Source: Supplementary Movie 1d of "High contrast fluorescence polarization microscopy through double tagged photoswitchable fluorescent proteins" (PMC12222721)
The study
The authors attach photoswitchable fluorescent proteins to membranes of living cells by one or two lipid anchors and image them by wide-field fluorescence polarization microscopy, in which the polarization of the excitation light is rotated stepwise.

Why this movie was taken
It compares the two tagging designs in living cultured mouse hippocampal neurons (dendritic branches with spines). Left column: rsGreenF with one anchor (farnesyl); a is a schematic, b and c are two examples. Right column: rsGreenF with two anchors (palmitoyl and farnesyl); d is a schematic, e and f are two examples. The schematics are drawings, not data. In each pair, the left image (red scale) is background-corrected fluorescence as the polarization rotates; the right image is coloured by Fourier analysis: hue is the phase of the modulation (label orientation), brightness its amplitude. One rotation is 15 frames, each averaged from 10 to 20 images of the same phase; the file appears to repeat this cycle, so changes are with polarization angle, not biological time. Excitation 405 and 488 nm. Scale bar probably 2 µm (stated for a companion movie). No clock.

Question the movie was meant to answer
How does fluorescence vary with excitation polarization angle along the dendrites, and does this differ between the two tags?

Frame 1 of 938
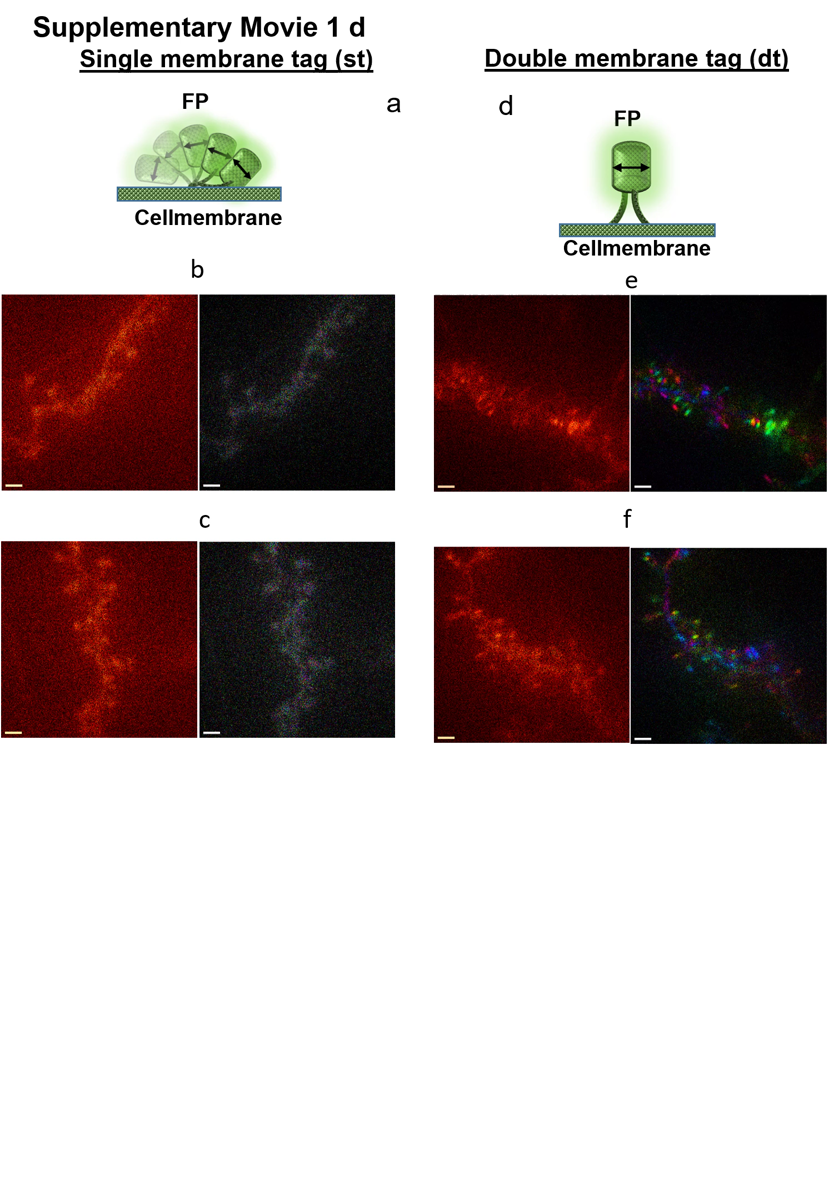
These are dendrites of living hippocampal neurons, whose shafts bear spines, the small protrusions that typically receive excitatory synapses. Their membranes carry rsGreenF, a barrel-shaped protein with its chromophore held rigidly inside. The chromophore absorbs best when the light's polarization lies along its transition dipole, so rotating the polarization tests whether neighbouring molecules share an orientation. The idea behind the comparison is that a single farnesyl anchor leaves the barrel free to swing, averaging out its orientation, while adding a palmitoyl anchor restrains it relative to the membrane. In other work with lipid-anchored GFP, one anchor weakened the alignment but did not abolish it (PMC7881160), so the outcome here is not a foregone conclusion. Restrained dipoles would follow the membrane as it curves around shaft and spines.

At this first angle, both tags outline dendrites and spine-like protrusions. The double-tagged dendrites are uneven, with a bright cluster along one stretch of example e, but one angle cannot separate favourable alignment from more protein or overlapping membrane. The Fourier maps, which summarize the full rotation, already separate the tags: single-tagged dendrites are faint and nearly neutral, with no clear orientation domains, whereas double-tagged ones break into small, strongly modulated patches whose phases differ between neighbours. This fits ordered label on membranes facing different directions, probably spine surfaces and shaft edges. The coming frames should show whether those patches brighten at different angles while single-tagged dendrites stay steady.

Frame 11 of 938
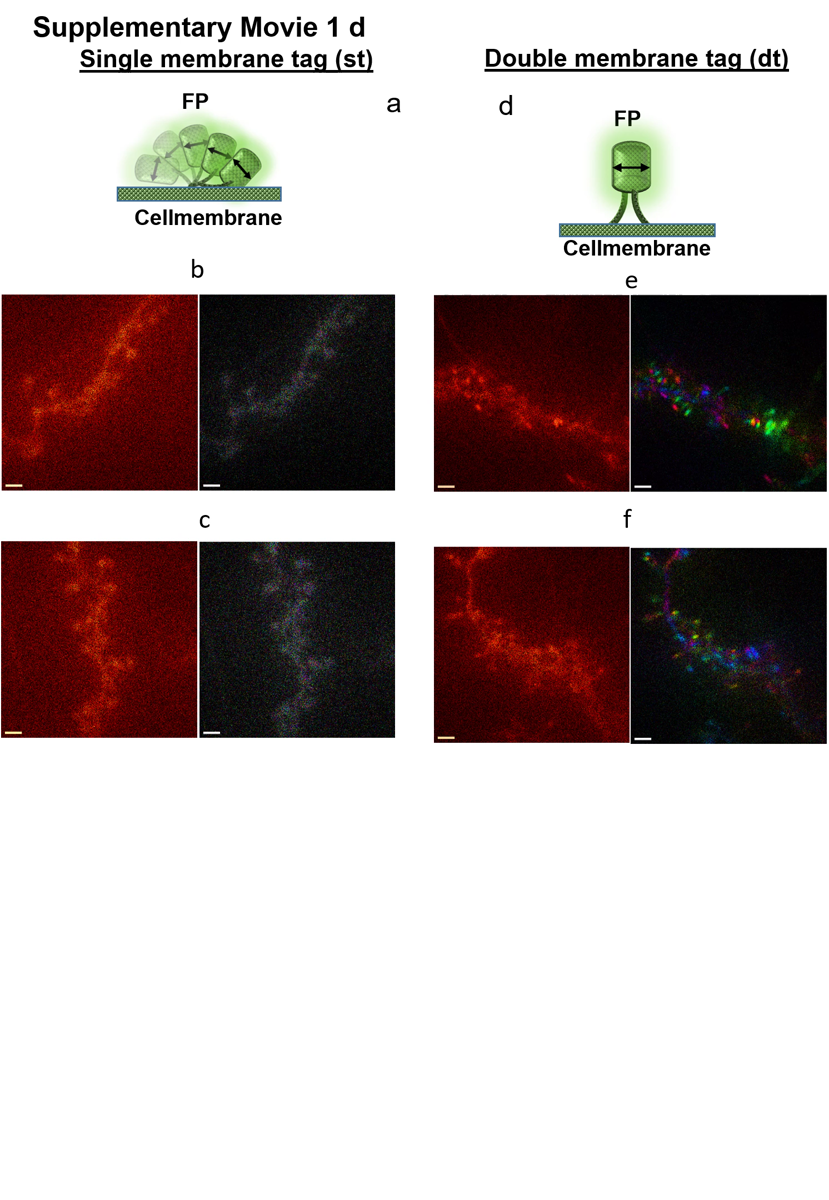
The double-tagged rsGreenF molecules now show that they share orientations locally. As the polarization turns, different stretches of membrane come into line with it and take turns absorbing. In example e, the cluster that dominated at the first angle is still bright a few frames later, then falls to about half, while a spot beside it stays bright. Spine-sized patches farther along the shaft strengthen, one of them roughly doubling, and a thin process below the shaft lights up. In example f, several spots dim as the slender connecting neurite brightens, as expected if membranes flanking a straight, narrow tube hold their dipoles at a similar angle.

The cluster's early brightness therefore depended strongly on alignment, although it may also hold more protein or overlapping membrane than its neighbours. Bleaching or off-switching alone would not brighten some sites while dimming others, and the dendrites keep their shape, so spine movement is unlikely. Single-tagged dendrites stay nearly steady, consistent with a freely swinging barrel. A return to the starting pattern after a full rotation would confirm this.

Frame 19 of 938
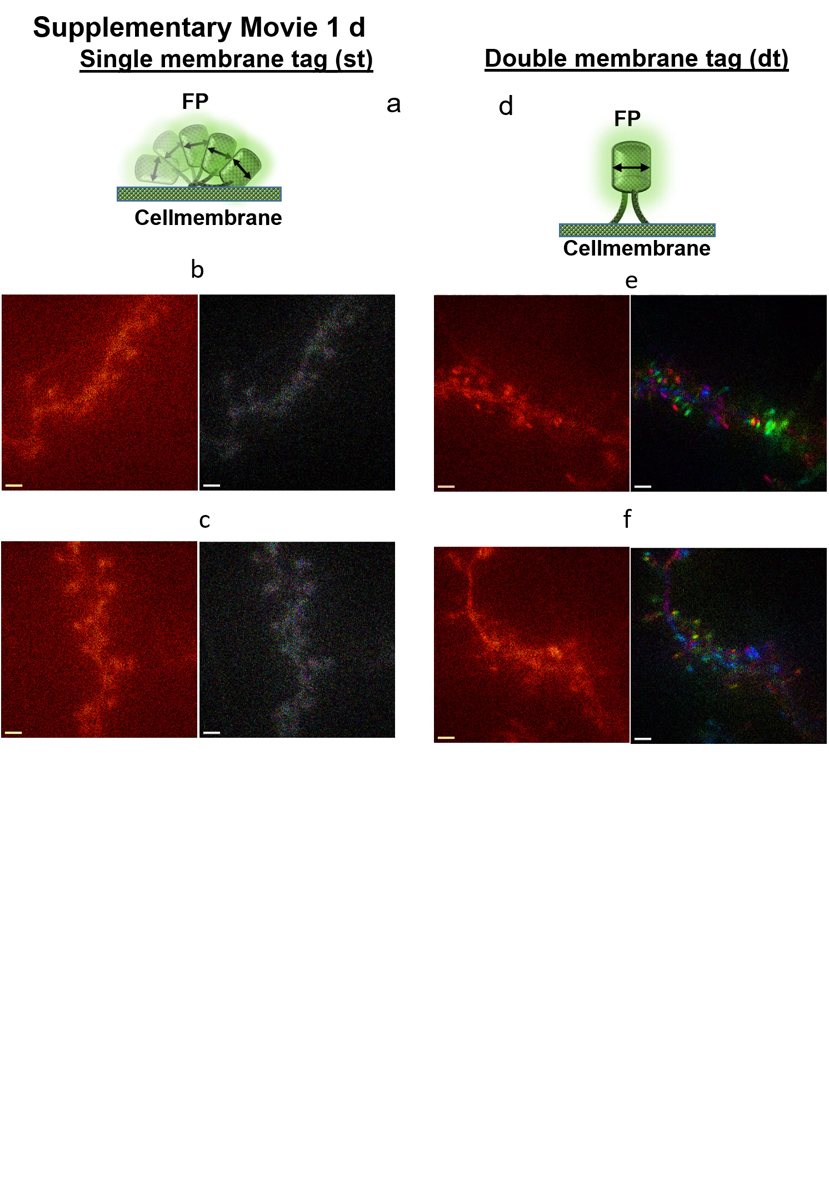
The polarization has now turned into line with another set of double-tagged rsGreenF dipoles, so the bright sites move on while the dendrites stay where they are. In example e, the spot that outlasted the cluster weakens and the far part of the thin process fades, while spine-sized membrane patches along the opposite stretch of shaft strengthen. In example f, the slender neurite stays bright into its junction with the shaft, and a patch farther along, strongly modulated in the Fourier map, nearly doubles and becomes one of the brightest sites. Rises and falls within one dendrite argue against uniform bleaching or switching, and fit dipoles held at angles set by local membrane curvature.

Single-tagged dendrites show no comparable exchange. Their brightness above background varies by only about 2% from angle to angle, without a trend, which is camera grain rather than a response to polarization and is what freely swinging barrels would give. The first cluster in e has not returned, so the closing of the cycle remains untested; each polarization step lasts two or three movie frames.

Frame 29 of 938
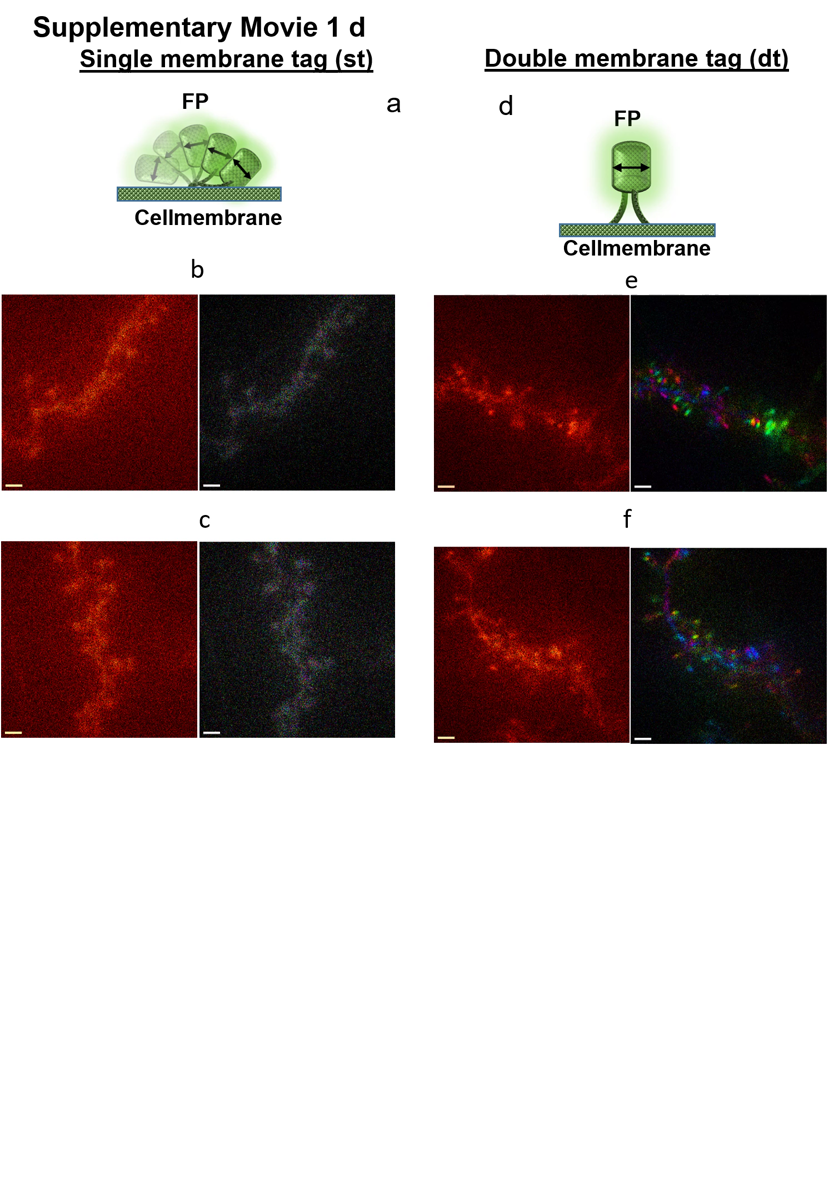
The double-tagged rsGreenF dipoles are returning toward their starting alignment with the light, as a fixed orientation pattern predicts. In example e, the first cluster brightens stepwise until it again dominates its dendrite. Along the opposite stretch some spots fade almost completely, while others pass through their own peak and are still bright, so that stretch holds membrane facing several ways. The cluster's neighbouring patches largely share one phase in the Fourier map, so they rise together. The thin curved process is especially telling: its bright segment shifts from one limb around the bend to the other, as expected if the dipoles turn with the membrane.

In example f, the slender neurite stays bright at first and then fades, the prominent patch peaks and weakens, and small spine-like spots near the junction become clearer. The cluster's recovery rules out irreversible bleaching as the cause of its earlier loss. Single-tagged dendrites show no variation beyond grain, which fits wide barrel swing rather than missing protein, since their shafts and spines remain clearly labelled.

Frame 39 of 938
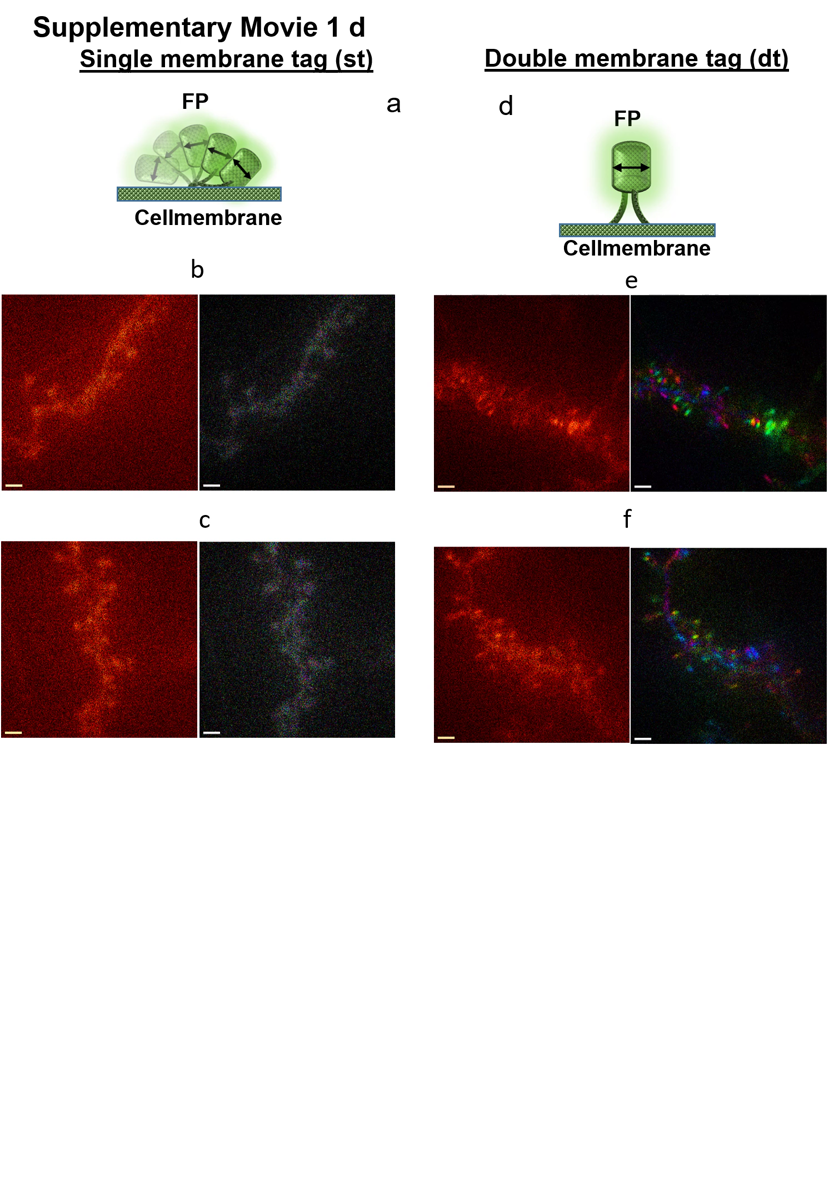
The double-tagged rsGreenF dipoles keep their fixed order of turns as the light rotates. In example e, the main cluster stays bright throughout, and small patches on its shaft side, which have a different phase in the Fourier map, strengthen after it. One of these is probably the spot that outlasted the cluster earlier, so the same phase lag appears to recur. Along the opposite stretch, several rounded spots give way to short, slanted streaks, probably other faces of spine or shaft membrane coming into line. In the thin process, brightness moves from the lower limb to the segment nearer the cluster, which fits dipoles turning with the membrane.

In example f, the slender neurite and the prominent patch dim, while a spine-like spot near the junction becomes the clearest point and the shaft looks more even. Because neighbouring sites rise and fall in opposite directions, protein loss is a poor explanation. Single-tagged dendrites again barely change.

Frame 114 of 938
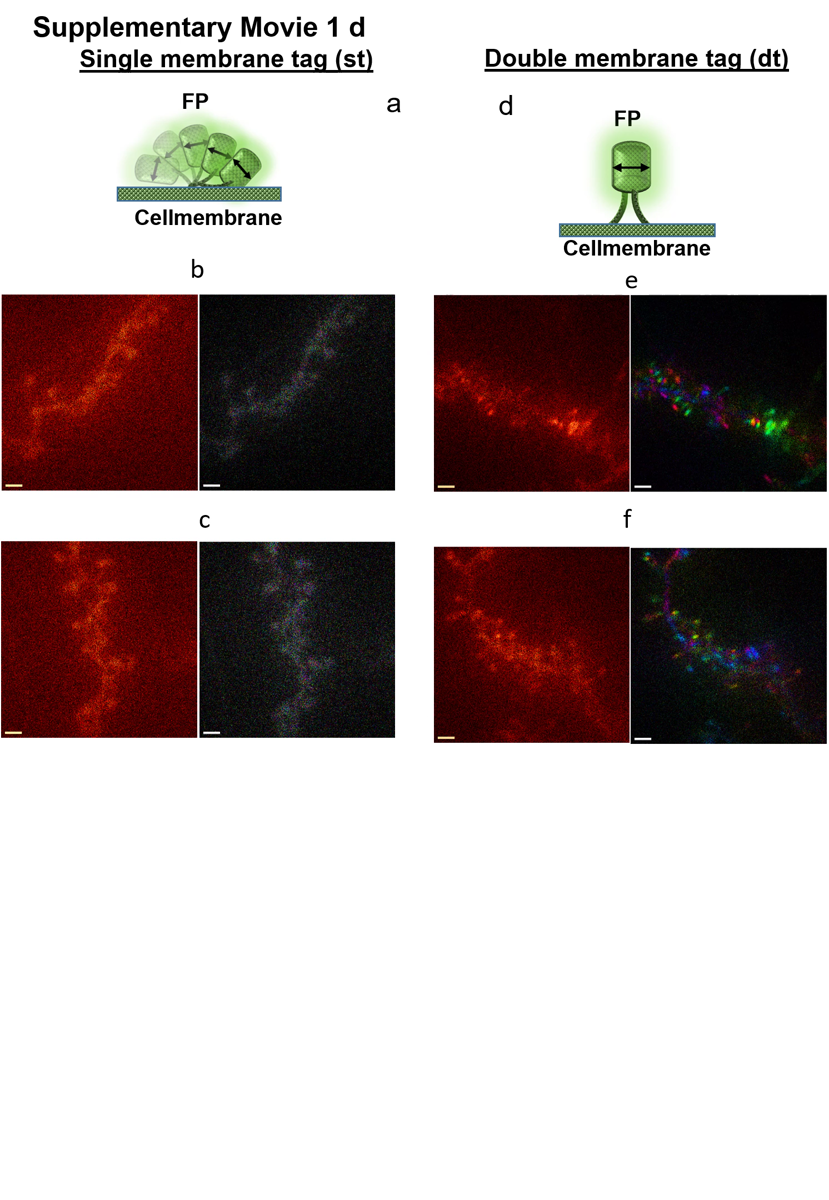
The double-tagged rsGreenF molecules go through the same order of turns again. In example e, the main cluster fades before its neighbouring spot, nearly disappears as spots along the rest of the shaft stand out, then recovers. In example f, the slender neurite brightens first, the prominent patch peaks later, and both have dimmed by now while small spots near the junction remain clear. The current pattern is within about one polarization step of the previous one. Every frame repeats one of the same 15 images, down to the grain, so the unchanged shafts and spines say nothing about membrane stability over time.

Single-tagged dendrites remain steady at every angle. Weak modulation shows only that the dipoles span many angles; rapid swinging, a fixed mixture of tilts, or a common tilt midway between membrane plane and normal would look alike. Nor, without a displayed polarization angle, can these frames say whether double-tagged dipoles lie parallel to the membrane, as the schematic suggests. In other work with GFP on two lipid anchors, the dipoles lay closer to perpendicular to the membrane (PMC7881160), so the drawing should not be taken as a measurement.

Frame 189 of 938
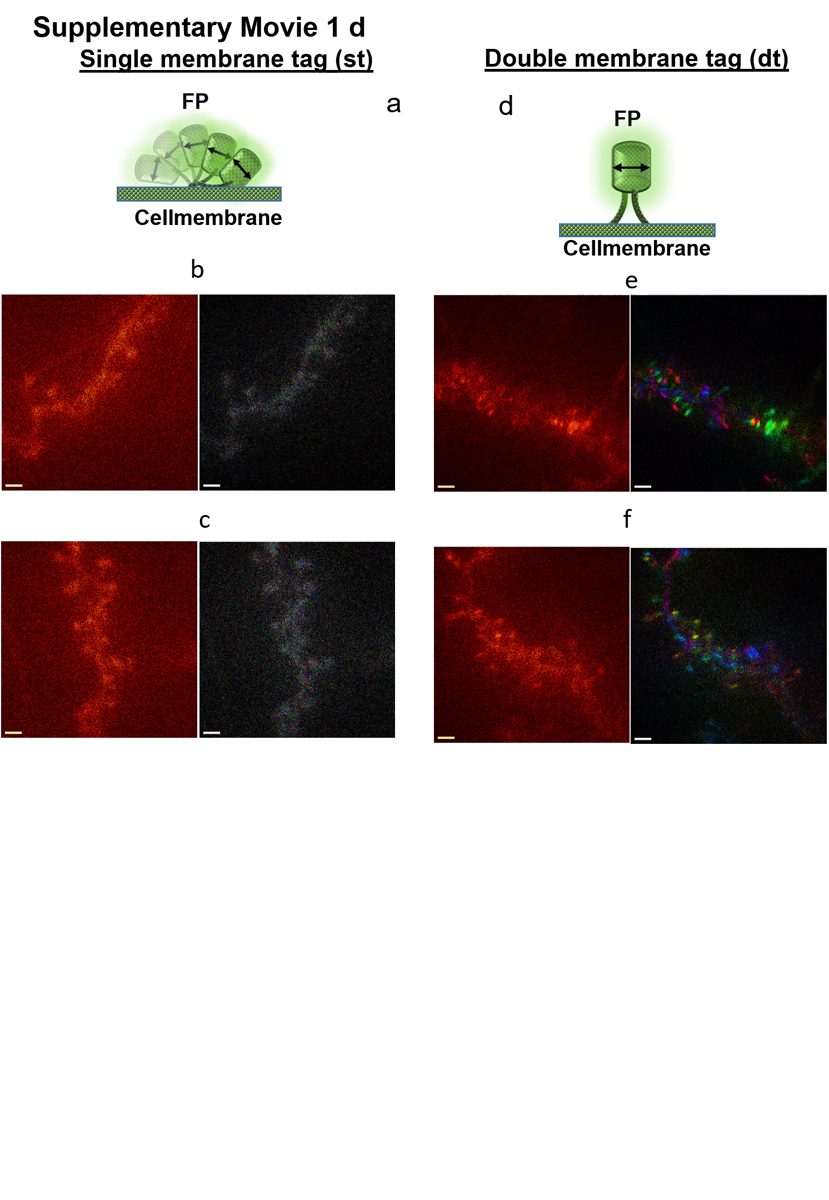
The double-tagged rsGreenF molecules are now only a small step further round the polarization cycle. In example e the main cluster is still bright, while the thin process has shifted its brightness from the lower limb to the segment nearer the cluster, as before. Unchanged spine shapes and peak brightness cannot show that the neuron is stable or that bleaching is absent, because the frames replay one phase-averaged rotation.

The timing adds one point. In example e the cluster is weakest about half a cycle before its peak, when spots and shaft membrane elsewhere on the dendrite stand out. Absorption repeats every 180° of polarization, so the average dipole directions of the cluster and of the sites that stand out at its minimum differ by about 60° to 90° in the image plane. Other spots on the same dendrite lie much closer to the cluster's direction. Differently facing spine and shaft membranes could produce this spread. Single-tagged dendrites show no such opposition.

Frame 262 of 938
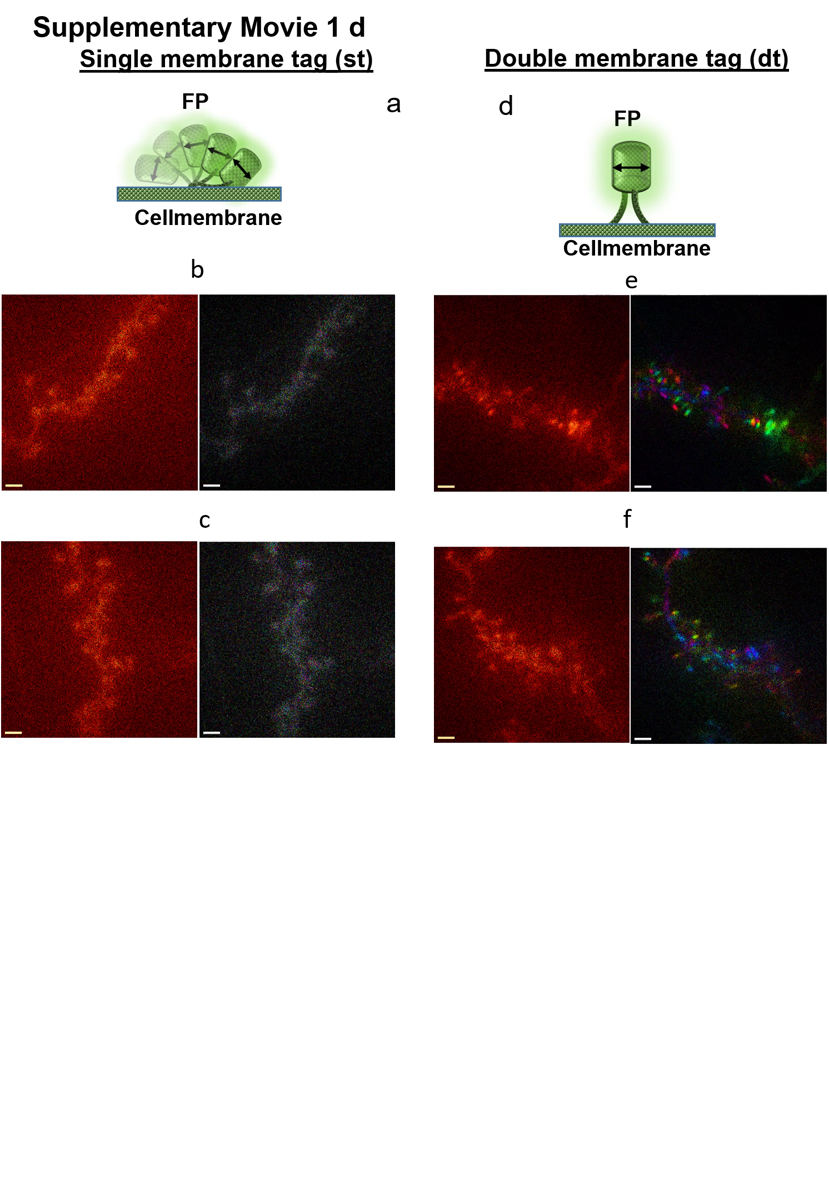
The double-tagged rsGreenF molecules are now slightly earlier in the polarization cycle than in the previous state. In example e, the thin process is bright in its lower limb rather than in the segment nearer the cluster, and a slanted spine-like protrusion on the opposite stretch stands out.

In example f, the slender neurite does not brighten all at once. The straight stretch peaks first, and the bend leading into the shaft peaks three to four of the fifteen polarization steps later, while the straight stretch fades. At 12° per step this is roughly 45°, close to the 35° or so through which the neurite turns there. This matches the process in e and supports dipoles that turn with the membrane. In other cells, a farnesylated GFP fusion diffuses on membranes at about 1 µm²/s, fast enough to cross a spine-sized patch within a second (PMC7793866), so the pattern probably belongs to local membrane geometry, with molecules adopting the angle of wherever they sit; this movie does not show diffusion directly. Single-tagged dendrites remain nearly steady, without this travelling brightness.

